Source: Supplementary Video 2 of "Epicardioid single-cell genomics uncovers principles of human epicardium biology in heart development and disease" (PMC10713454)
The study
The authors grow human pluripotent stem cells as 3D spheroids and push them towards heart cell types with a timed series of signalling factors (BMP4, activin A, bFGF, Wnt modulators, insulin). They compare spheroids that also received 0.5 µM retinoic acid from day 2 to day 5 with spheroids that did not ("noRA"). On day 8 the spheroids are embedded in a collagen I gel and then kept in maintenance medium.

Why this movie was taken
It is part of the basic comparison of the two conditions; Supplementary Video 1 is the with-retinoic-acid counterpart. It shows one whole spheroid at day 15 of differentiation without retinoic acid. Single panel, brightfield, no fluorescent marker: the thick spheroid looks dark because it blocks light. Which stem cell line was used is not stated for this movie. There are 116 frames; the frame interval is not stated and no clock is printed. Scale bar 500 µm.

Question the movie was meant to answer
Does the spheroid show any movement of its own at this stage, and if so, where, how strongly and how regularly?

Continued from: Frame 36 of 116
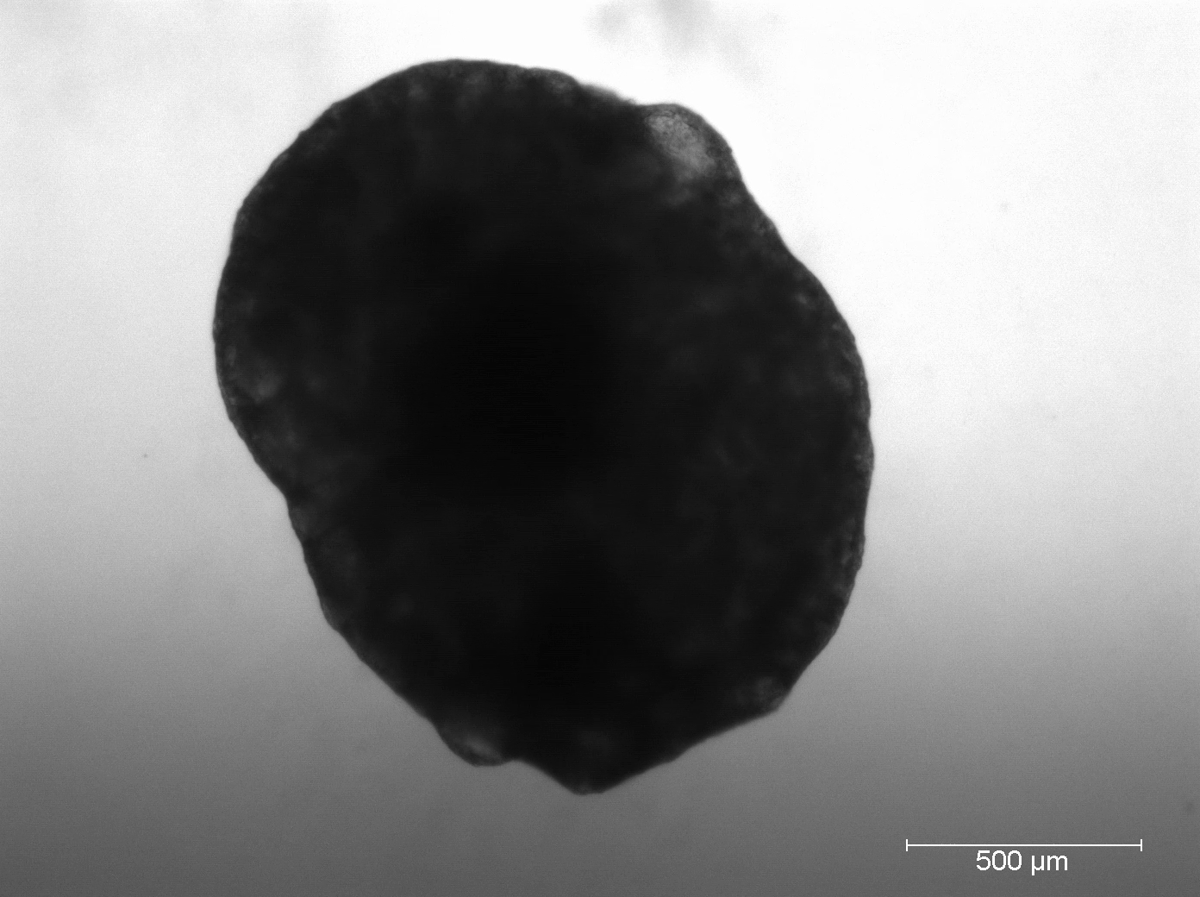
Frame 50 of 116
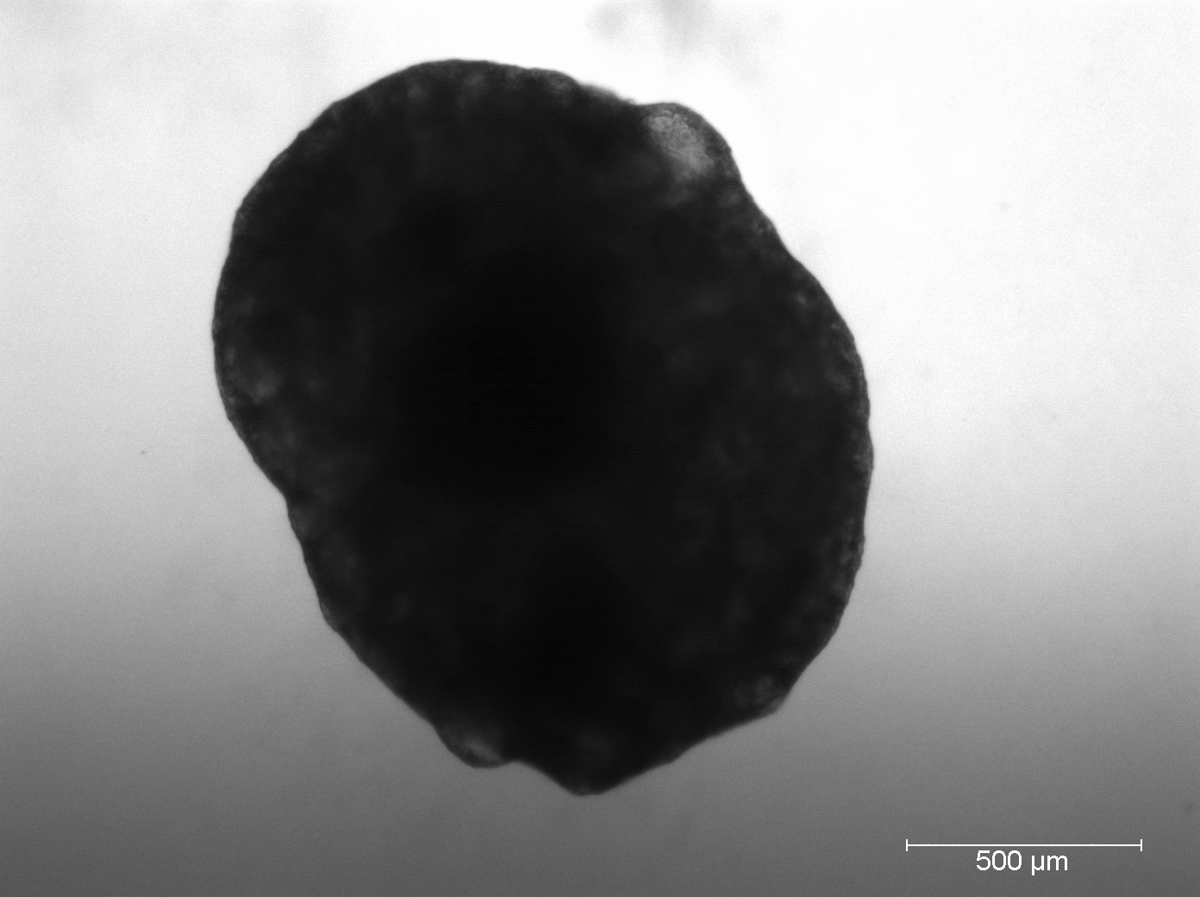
The spheroid rests again after its second beat, and the last part of its relaxation fades over the following frames: the pole, blister and bulge are back at their resting outline well before frame 50. The tissue has regained the same shape after both beats, so the deformation appears elastic and leaves no lasting change.

Around frames 37 and 38 the whole spheroid also shifts sideways by 2 to 3 µm and then eases back. Opposite flanks move the same way and its silhouette does not shrink, as it does in a beat, so this is a small displacement of the tissue, not muscle shortening.

The cardiomyocytes are probably back in diastole, with low cytosolic calcium and few attached crossbridges, while pacemaker-like cells drift toward threshold. Fourteen frames of rest is still less than half the interval of about 31 frames between the two contractions, so this pause is expected and does not show failing activity. If that interval is the true period, the next onset should come near frame 65; a clearly earlier or later one would point to an irregular rhythm.

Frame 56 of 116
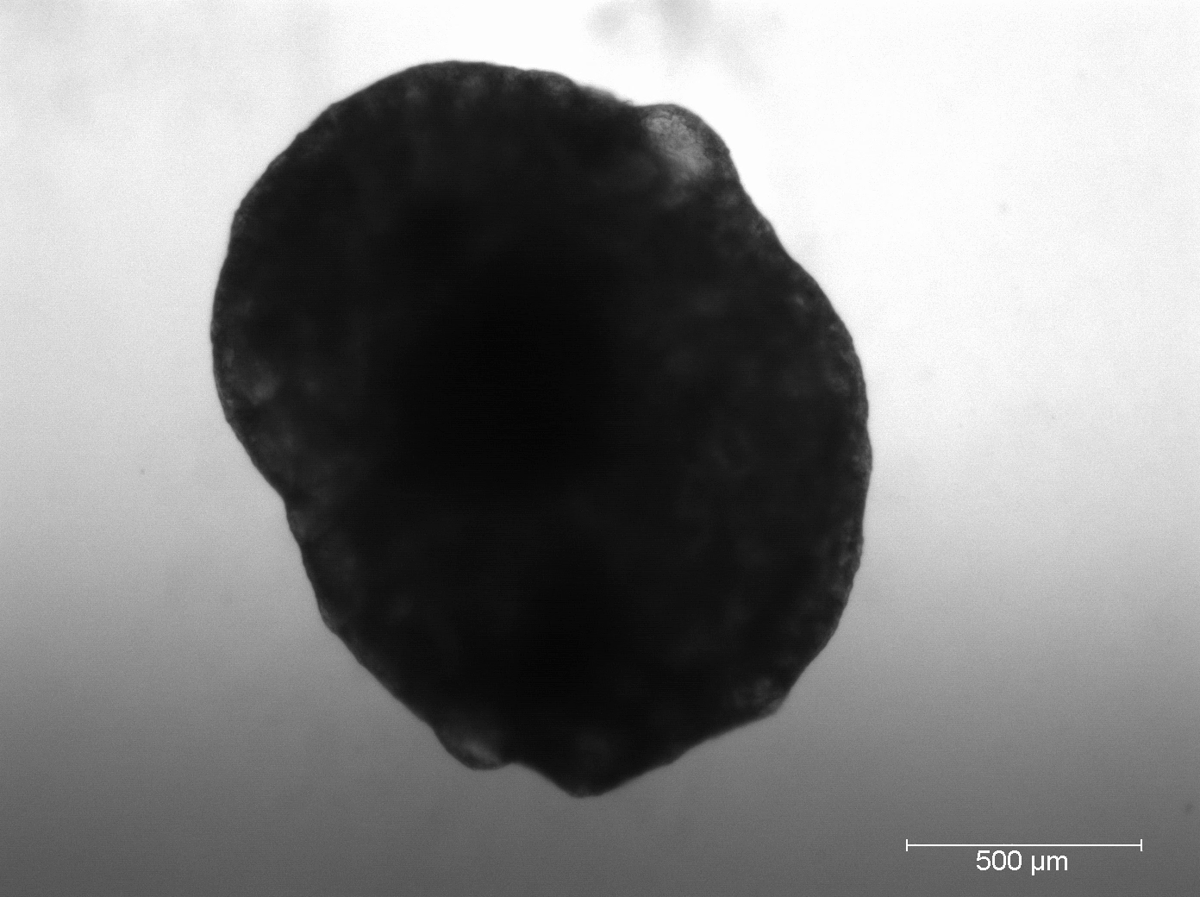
The spheroid stays relaxed, with no third contraction by frame 56, but it is suddenly displaced. After lying almost still from frame 50 to 55, the whole outline moves about 5 µm in one frame step, toward the flank on the blister side. Opposite flanks move the same way, the large bulge keeps its rounded shoulder, and the pole and blister travel outward with the rest instead of drawing in. The body moves as one piece, so this is a shift of the sample, too abrupt for slow drift, and not muscle shortening, which in both beats deformed the tissue unevenly.

The pause is now 20 frames since frame 36, and 22 since the second onset, still short of the interval of about 31 frames. The rhythm-setting cells have therefore not triggered a visible early beat. Probably they are still depolarising slowly toward threshold while the coupled cardiomyocytes remain in diastole. This is compatible with a steady, slow rhythm but does not yet show one; the test remains whether the next onset comes near frame 65.

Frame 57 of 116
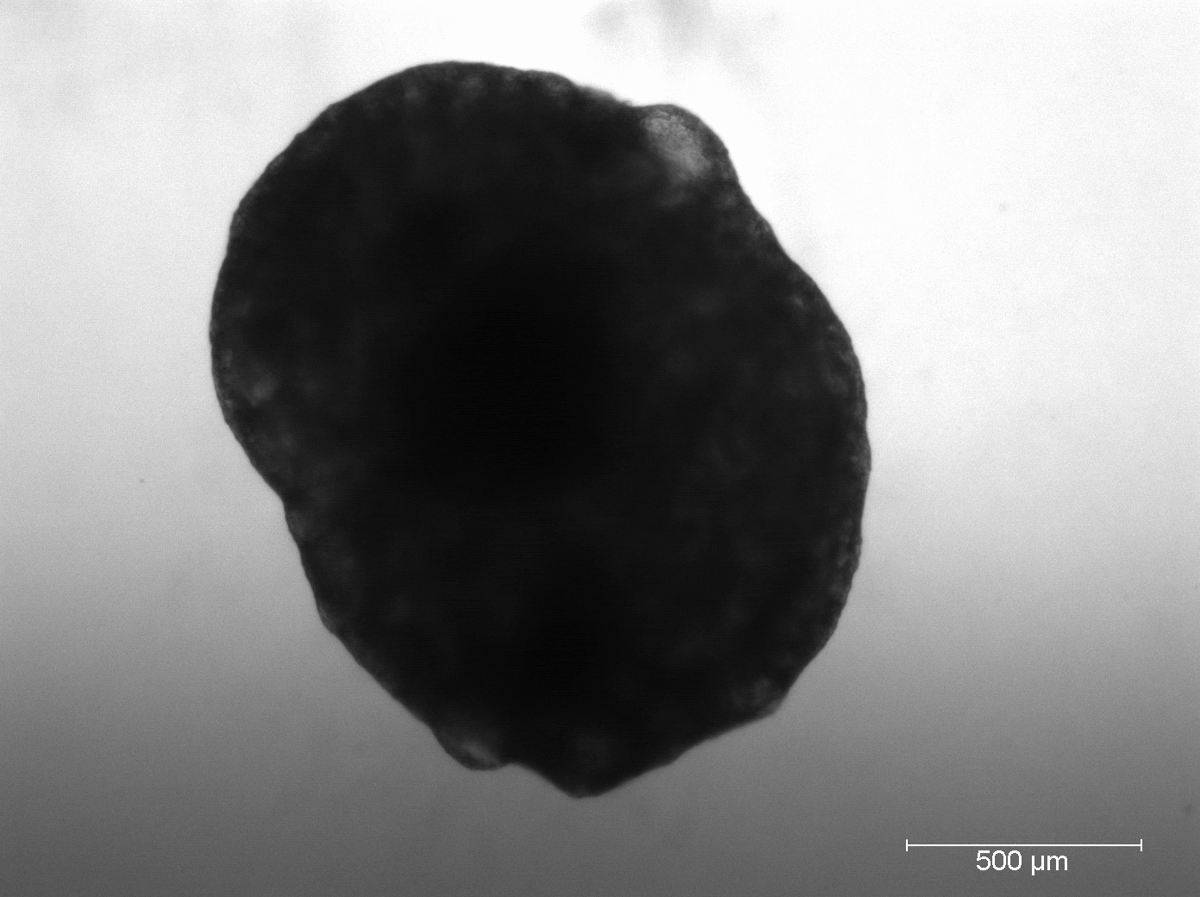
The spheroid remains relaxed, with no third beat yet. Its flank below the large bulge moves by only about 2 to 5 µm. The opposite flank shifts the same way, and the pale texture just inside the rim travels with the surface, so the tissue is displaced rather than shortened. The pole and small blister stay in place, and the bulge keeps its rounded shoulder, unlike both earlier onsets, when these ends deformed within one frame step.

This is most simply a slight movement of the sample. A faint contraction deep in the opaque core, rocking the spheroid against the collagen, is possible but has no distinctive support here. The cardiomyocytes are therefore probably still in diastole, with pacemaker-like cells below threshold. At 23 frames after the second onset, the wait is still shorter than the 31-frame interval, so the rhythm remains untested.

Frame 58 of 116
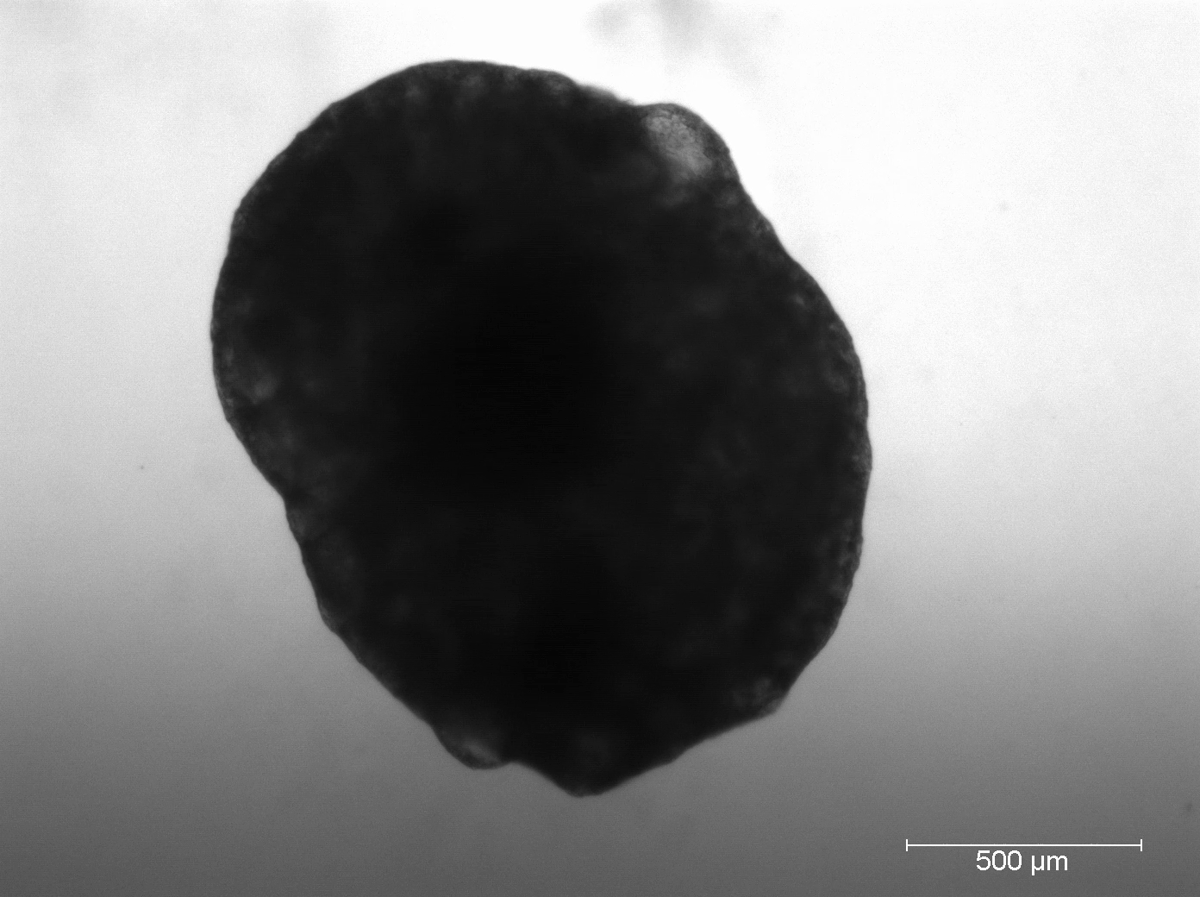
The spheroid remains relaxed, and no third beat begins; the displaced tissue is now moving back. At its furthest, at frame 57, it lay 7 to 8 µm from its resting place. By frame 58 it has recovered about 3 µm of that, and both flanks, the large bulge, the pole and the blister return together. The bulge keeps its rounded shoulder, and the uneven inward pull that marked both earlier onsets is absent.

A sudden push followed by return looks like passive elastic recoil, probably of the soft gel or whatever else holds the spheroid, after an outside disturbance. A faint pull from deep muscle rocking the spheroid cannot be excluded, but nothing in its shape supports it. The cardiomyocytes are therefore probably still in diastole, with the rhythm-setting cells not yet at threshold. Now 24 frames after the second onset, the pause remains shorter than the interval of about 31 frames, so it shows neither failing nor irregular activity.

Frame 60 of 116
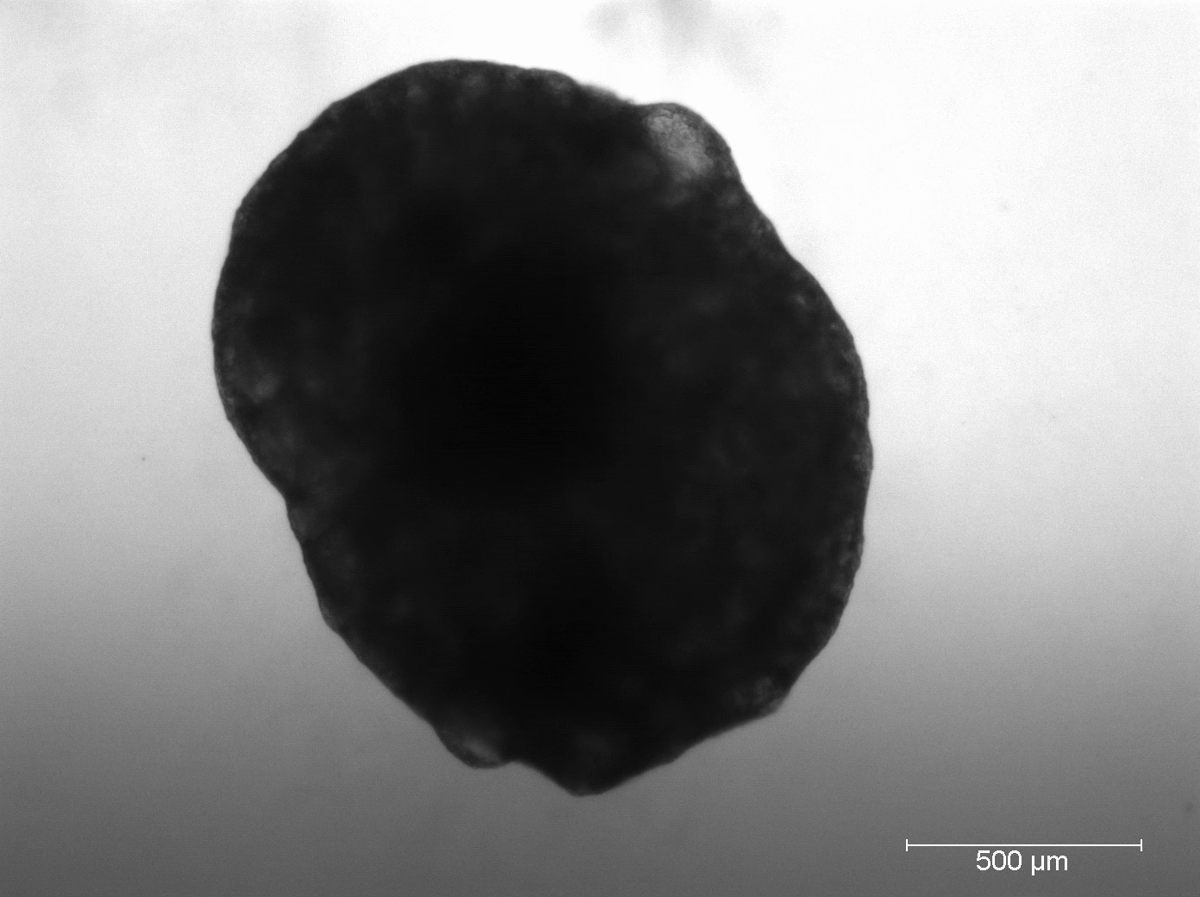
The spheroid remains relaxed, with no third beat by frame 60, and has almost finished returning to its resting place. It moves back by nearly 2 µm and then 1 µm, so each step is smaller than the last and less than 2 µm of the 7 to 8 µm push remains. Flanks, bulge, pole and blister move together, without the uneven deformation of a beat. Debris outside the tissue had also been shifted slightly and settles back, so the surroundings were disturbed as well, which favours an outside push over a pull from deep muscle.

A return that slows as it nears rest is typical of a soft, damped material, probably the gel around the spheroid. The cardiomyocytes themselves are probably still in diastole, with calcium low and the rhythm-setting cells below threshold. The wait is now 26 frames since the second onset, about five short of the one measured interval. No visible early beat has followed the push, but regularity is still untested.

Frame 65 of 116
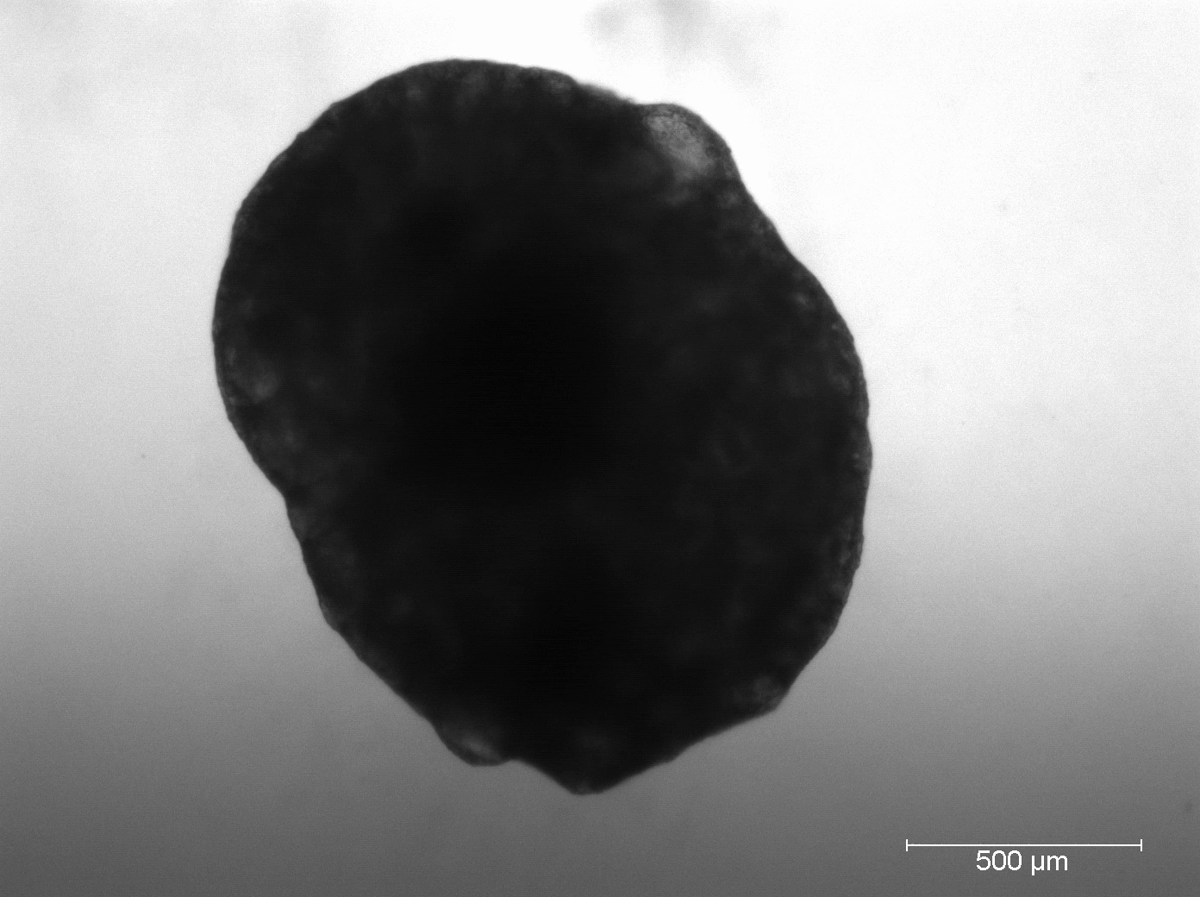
The spheroid begins a third contraction, on the schedule set by the first two. It stays relaxed through frame 64, apart from another 2 µm shift of the whole body around frames 62 and 63. Then, within one frame step, the large bulge dips by about 3 µm and the dome beside it comes in by about 2 µm. At the other end the small blister draws in by about 3.5 µm and the neighbouring corner by about 2 µm, but the pole by only 1 to 1.5 µm. The two ends are therefore not yet in the proportions of the earlier contractions, when the pole moved several times further than the bulge.

Clear contraction at frames 3, 34 and 65 gives two intervals of 31 frames, so the rhythm is regular to within about a frame. Such timing points to a stable pacemaker-like source: its cells probably depolarise to threshold at a steady rate, then excite coupled cardiomyocytes along a similar route. The movement is weak, but it arises without added retinoic acid. The real beat rate stays unknown because the frame interval is not given.

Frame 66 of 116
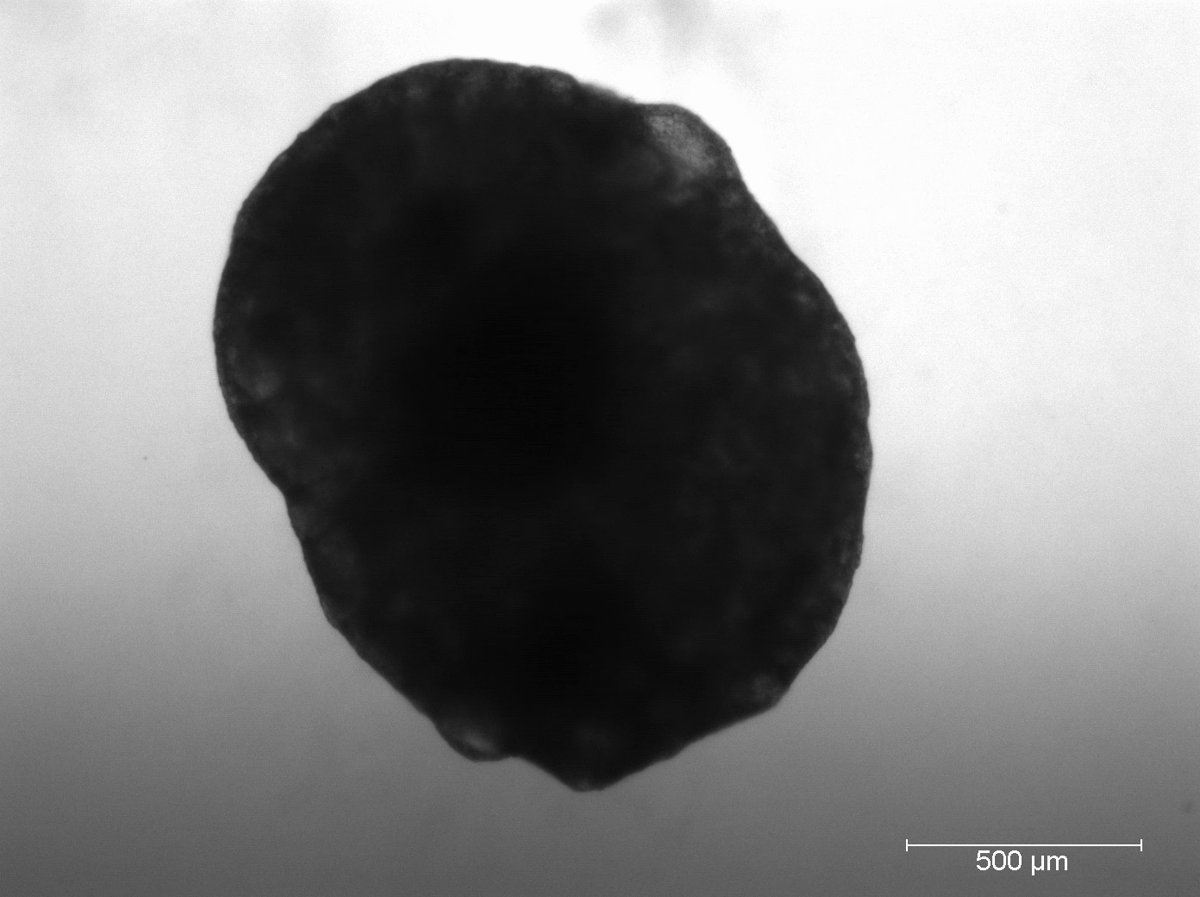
The spheroid completes its third contraction here, and the movement has now passed to the pole. The pole draws in by about 6.5 µm more, the small blister by about 9 µm, and the corner and the flank beyond the blister by 4 to 6 µm, while the flank next to the large bulge is pushed outward by about 3 µm. The bulge and the dome beside it hardly move further: they had covered about four fifths of their inward travel by frame 65, when the pole had covered only about a fifth.

The two ends therefore do not shorten in step; the bulge end leads and the pole follows within a frame or so. A partial frame alone would leave every part at the same fraction of its travel, so the lag is in the tissue. Excitation probably reaches muscle near the bulge first and spreads toward the pole, though a pole that is softer, more heavily loaded or pulled from deeper inside could also move late. Frame 65 simply caught the beat partway, as would happen if the period is slightly over 31 frames. Recovery has yet to be seen.

